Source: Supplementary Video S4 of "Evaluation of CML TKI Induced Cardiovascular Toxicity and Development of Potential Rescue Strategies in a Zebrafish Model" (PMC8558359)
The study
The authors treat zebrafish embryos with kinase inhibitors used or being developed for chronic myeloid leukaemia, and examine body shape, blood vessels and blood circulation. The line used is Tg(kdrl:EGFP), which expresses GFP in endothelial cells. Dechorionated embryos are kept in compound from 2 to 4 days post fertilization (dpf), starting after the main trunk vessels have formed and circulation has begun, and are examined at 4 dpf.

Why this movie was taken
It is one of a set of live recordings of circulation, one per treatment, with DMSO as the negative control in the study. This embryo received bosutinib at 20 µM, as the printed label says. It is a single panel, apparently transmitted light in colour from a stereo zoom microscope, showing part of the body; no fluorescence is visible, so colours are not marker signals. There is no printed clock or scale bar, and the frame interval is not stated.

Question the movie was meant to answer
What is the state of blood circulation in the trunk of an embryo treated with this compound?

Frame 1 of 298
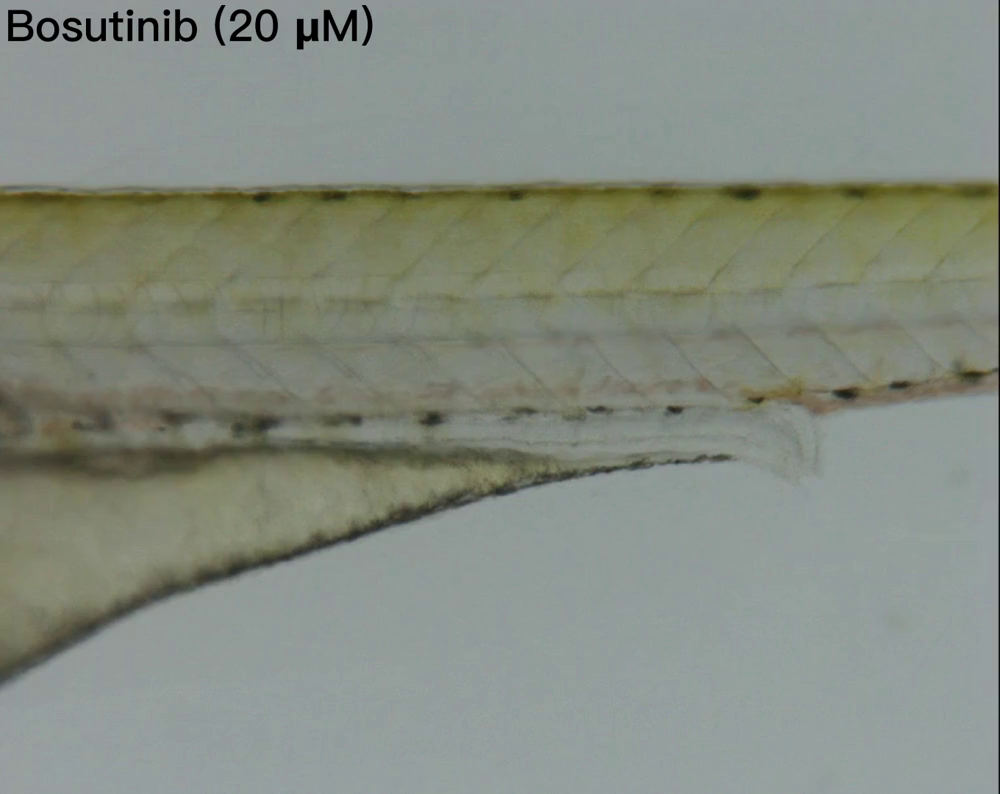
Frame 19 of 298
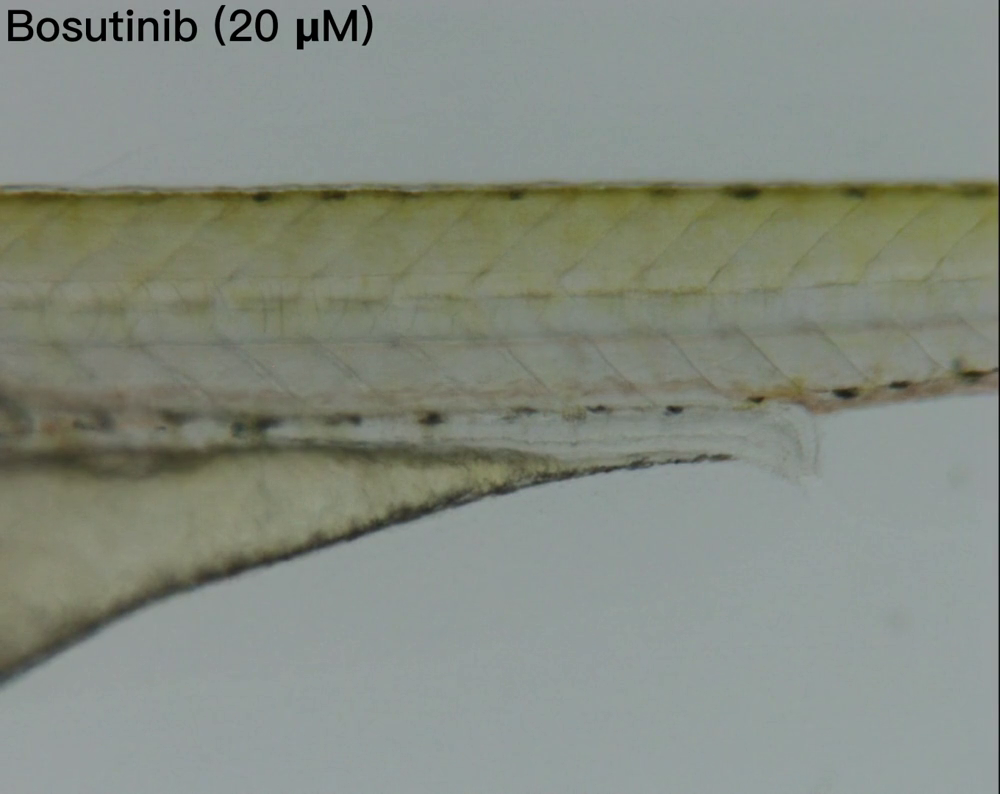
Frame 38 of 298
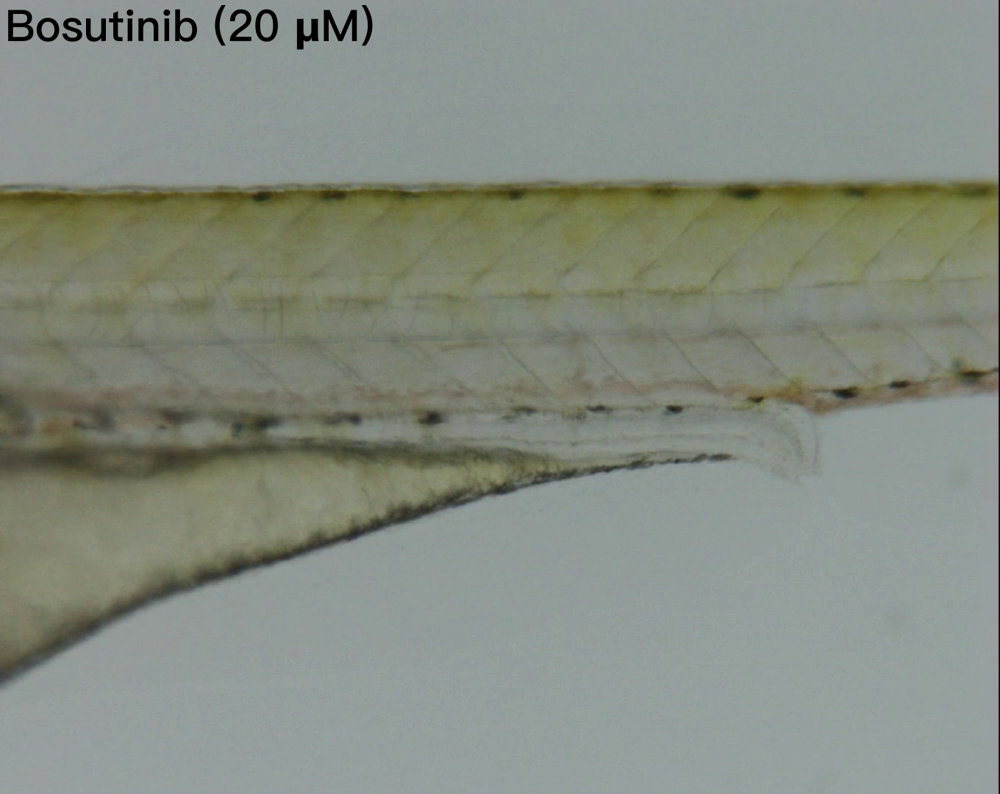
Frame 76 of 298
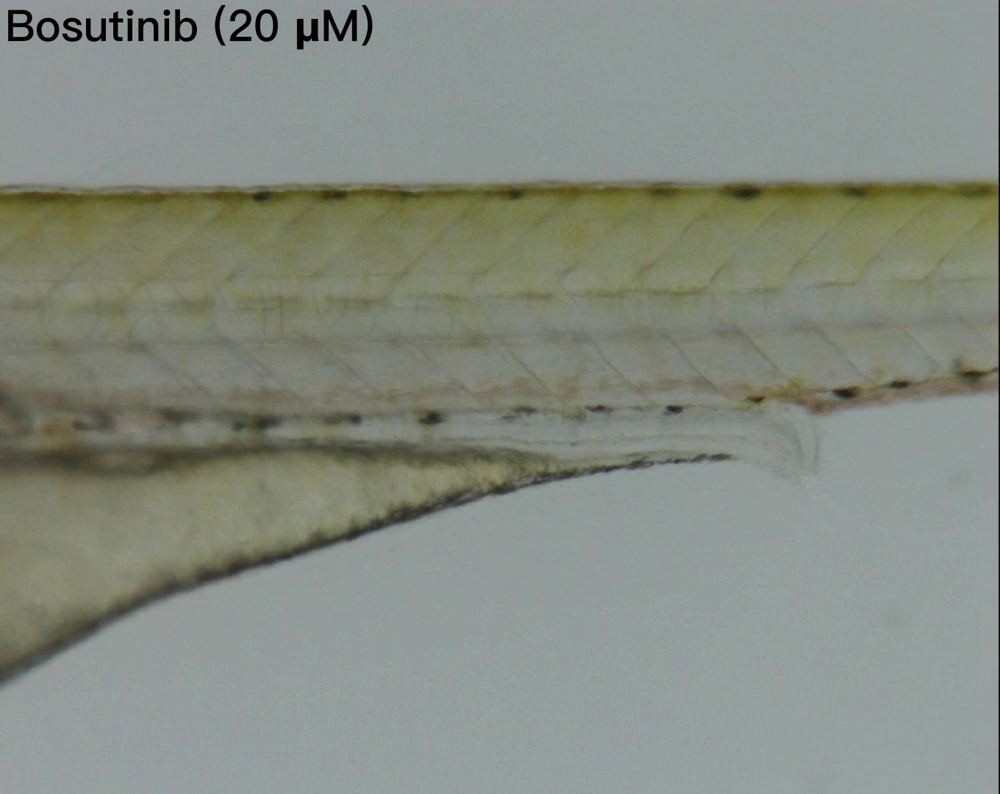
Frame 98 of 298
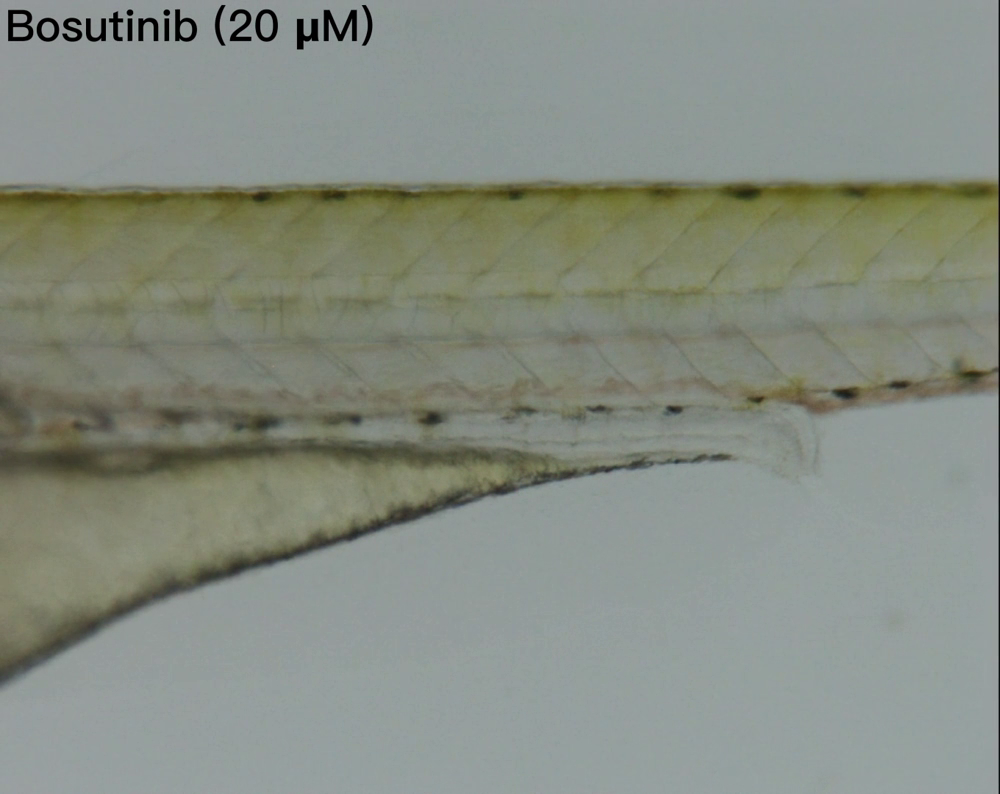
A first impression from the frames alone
Venous return looks slowed more than arterial supply. Red cells cross a segment in about 27-34 frames in the cardinal vein and about 6-8 frames in the aorta beside the yolk. Against the DMSO recording, the earlier notes put the venous slowing at about sixfold and the aortic slowing at two- to fourfold. In a closed loop, a weaker heart alone with unchanged vessel widths should slow both by a similar factor. If the difference is real, the vein may be relatively wider, the aorta relatively narrower, or more blood may bypass this stretch of vein. The vein-to-aorta speed ratio does not depend on frame rate, so it survives the main weakness of the comparison. Altered vessel calibre under SRC/ABL inhibition is my inference.

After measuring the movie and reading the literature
Extra vein slowing is not clearly established
In one bosutinib-treated zebrafish embryo blood is about six times slower in the main trunk vein and about four times slower in the main artery than in one untreated embryo, but the artery figure is too uncertain, and a nilotinib embryo too similar, to say the vein is specially affected.

The extra venous slowing is not established. It rests on one bosutinib embryo against one DMSO embryo, and two tests it needed did not support it.

First, specificity. Matched by distance from the cloaca, the aorta-to-vein speed ratio is 2.4-2.6 under bosutinib, but 2.1-2.4 under nilotinib, whose trunk vessels the paper calls normal. Of four measurable comparison embryos, one shares the high ratio, one (azilsartan rescue) is lower at 0.9-1.4, and two (DMSO, imatinib) have lower point values that are poorly resolved. My earlier comparison used identical image columns and missed the nilotinib match.

Second, precision. The DMSO ratio is 1.65-1.72, but its resampled range includes the bosutinib value at two of three time lags, separating narrowly at the third; half the DMSO movie alone gives up to 3.03. Beside the yolk, where the reader worked, the DMSO aorta cannot be measured.

What is seen is that both vessels are slow. In front of the cloaca, the bosutinib vein moves 6-6.5 pixels per real image against 36-39 in DMSO, a sixfold slowing as the reader said. The aorta moves 15-15.5 against 62-67, about fourfold, with weak DMSO correlations.

The uncertainty has a clear source. Only one file frame in about three is new, so a fast, pulsing control aorta is badly sampled. Neighbouring images read 30 pixels, longer intervals about 50-67. Synthetic pulsing flow gives the same low bias at one-image intervals and can read high at two. Thinning the bosutinib movie still returns its speeds, so large steps alone are not the problem. The reader's own refutation test, undersampled control aorta, is largely met. Nor is the ratio fixed within a fish: in this embryo it varies from 4.6 to 2.2 along the trunk.

The cause is untested. Selective aortic narrowing remains possible, about 30%: the paper's Fig 1B shows a thin aorta with a near-normal vein in 31/44 bosutinib embryos, and the moving-cell band is narrower in the filmed aorta. Against it, nilotinib and the rescued embryo have equally thin bands with opposite ratios. So band width cannot stand for lumen, and narrowing does not predict the ratio.

All five figures were opened; none plots speed, diameter or this ratio. The nearest physical precedent opened is a zebrafish aortic arch defect with faster aortic cells. Nothing here is new beyond a single-embryo ratio. High-speed recordings of several bosutinib, nilotinib and DMSO siblings at one matched segment, with lumen diameters, would decide it.

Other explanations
1. Selective aortic narrowing keeps aortic cells relatively fast (about 30%). For: Fig 1B shows a thin aorta and near-normal vein in bosutinib, 31/44 embryos; DA moving-cell band 8-9 px vs 12 in DMSO, PCV unchanged. Against: nilotinib has the same ratio (2.1-2.4) and the same thin band, yet the paper calls its vessels normal (34/45); the azilsartan rescue has a 9 px band and the lowest ratio (0.9-1.4), though it is reported as rescued. Band width therefore does not track reported lumen, and narrowing does not predict the ratio.

2. Individual variation, n=1 per group (about 10%). Measurable embryos span about 0.9-2.6. Not excluded.

3. More blood leaving by segmental shunts or another bypass (about 4%). Aortic speed does fall along the trunk, but shunt flow was not quantified or compared.

4. Dilated vein (about 1%). Against: PCV band 15-17 px vs 15-16 in DMSO; no enlargement in Fig 1B.

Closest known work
PMC8558359 (source, opened): aortic stenosis with a less affected vein and reduced circulation in bosutinib. Differs: no speeds.

PMC1955438 (passages opened): laser-scanning velocimetry in zebrafish; morphants with an aortic arch defect have higher peak cell speed (0.182 vs 0.076 cm/s), explained by a constriction acting as a nozzle; fast line rates required. Nearest for the physics and for the sampling problem. Differs: genetic, no vein comparison.

PMC7838594 (passages opened): ibrutinib shrinks both DA and PCV and arrests flow. Differs: both vessels, no speed ratio.

PMC9570146 (passages opened): ponatinib, and ponatinib plus asciminib, lower blood-flow velocity. Differs: no vein or bosutinib in the passages returned.

PMC10721208 (passages opened): trunk network flow model; background only.

Left as new: only a speed ratio in one embryo, not separated from control.

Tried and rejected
My earlier statement that 0 of 4 movies shares the high ratio: withdrawn. It used the same image columns in all movies; matched to the cloaca, nilotinib reaches 2.1-2.4. Cloaca positions were set by eye.
Earlier 55% for aortic narrowing: lowered to 30% for the same reason.
Lag 1 for control aortas: biased low by pulsatile flow. Lag 2 can be biased high.
DMSO and imatinib aorta beside the yolk and further forward: weak or failing peaks. Imatinib lag 4 failed.
Nilotinib half-movie and forward bootstraps include failures (ratios of 4 to 17).
Ponatinib+valsartan: peaks at the lowest lag, unusable. Dasatinib folder: no clear moving band, no speed attempted.
Band width as lumen: rejected, since nilotinib and azilsartan rescue contradict it.
No absolute speeds: no clock or scale printed.

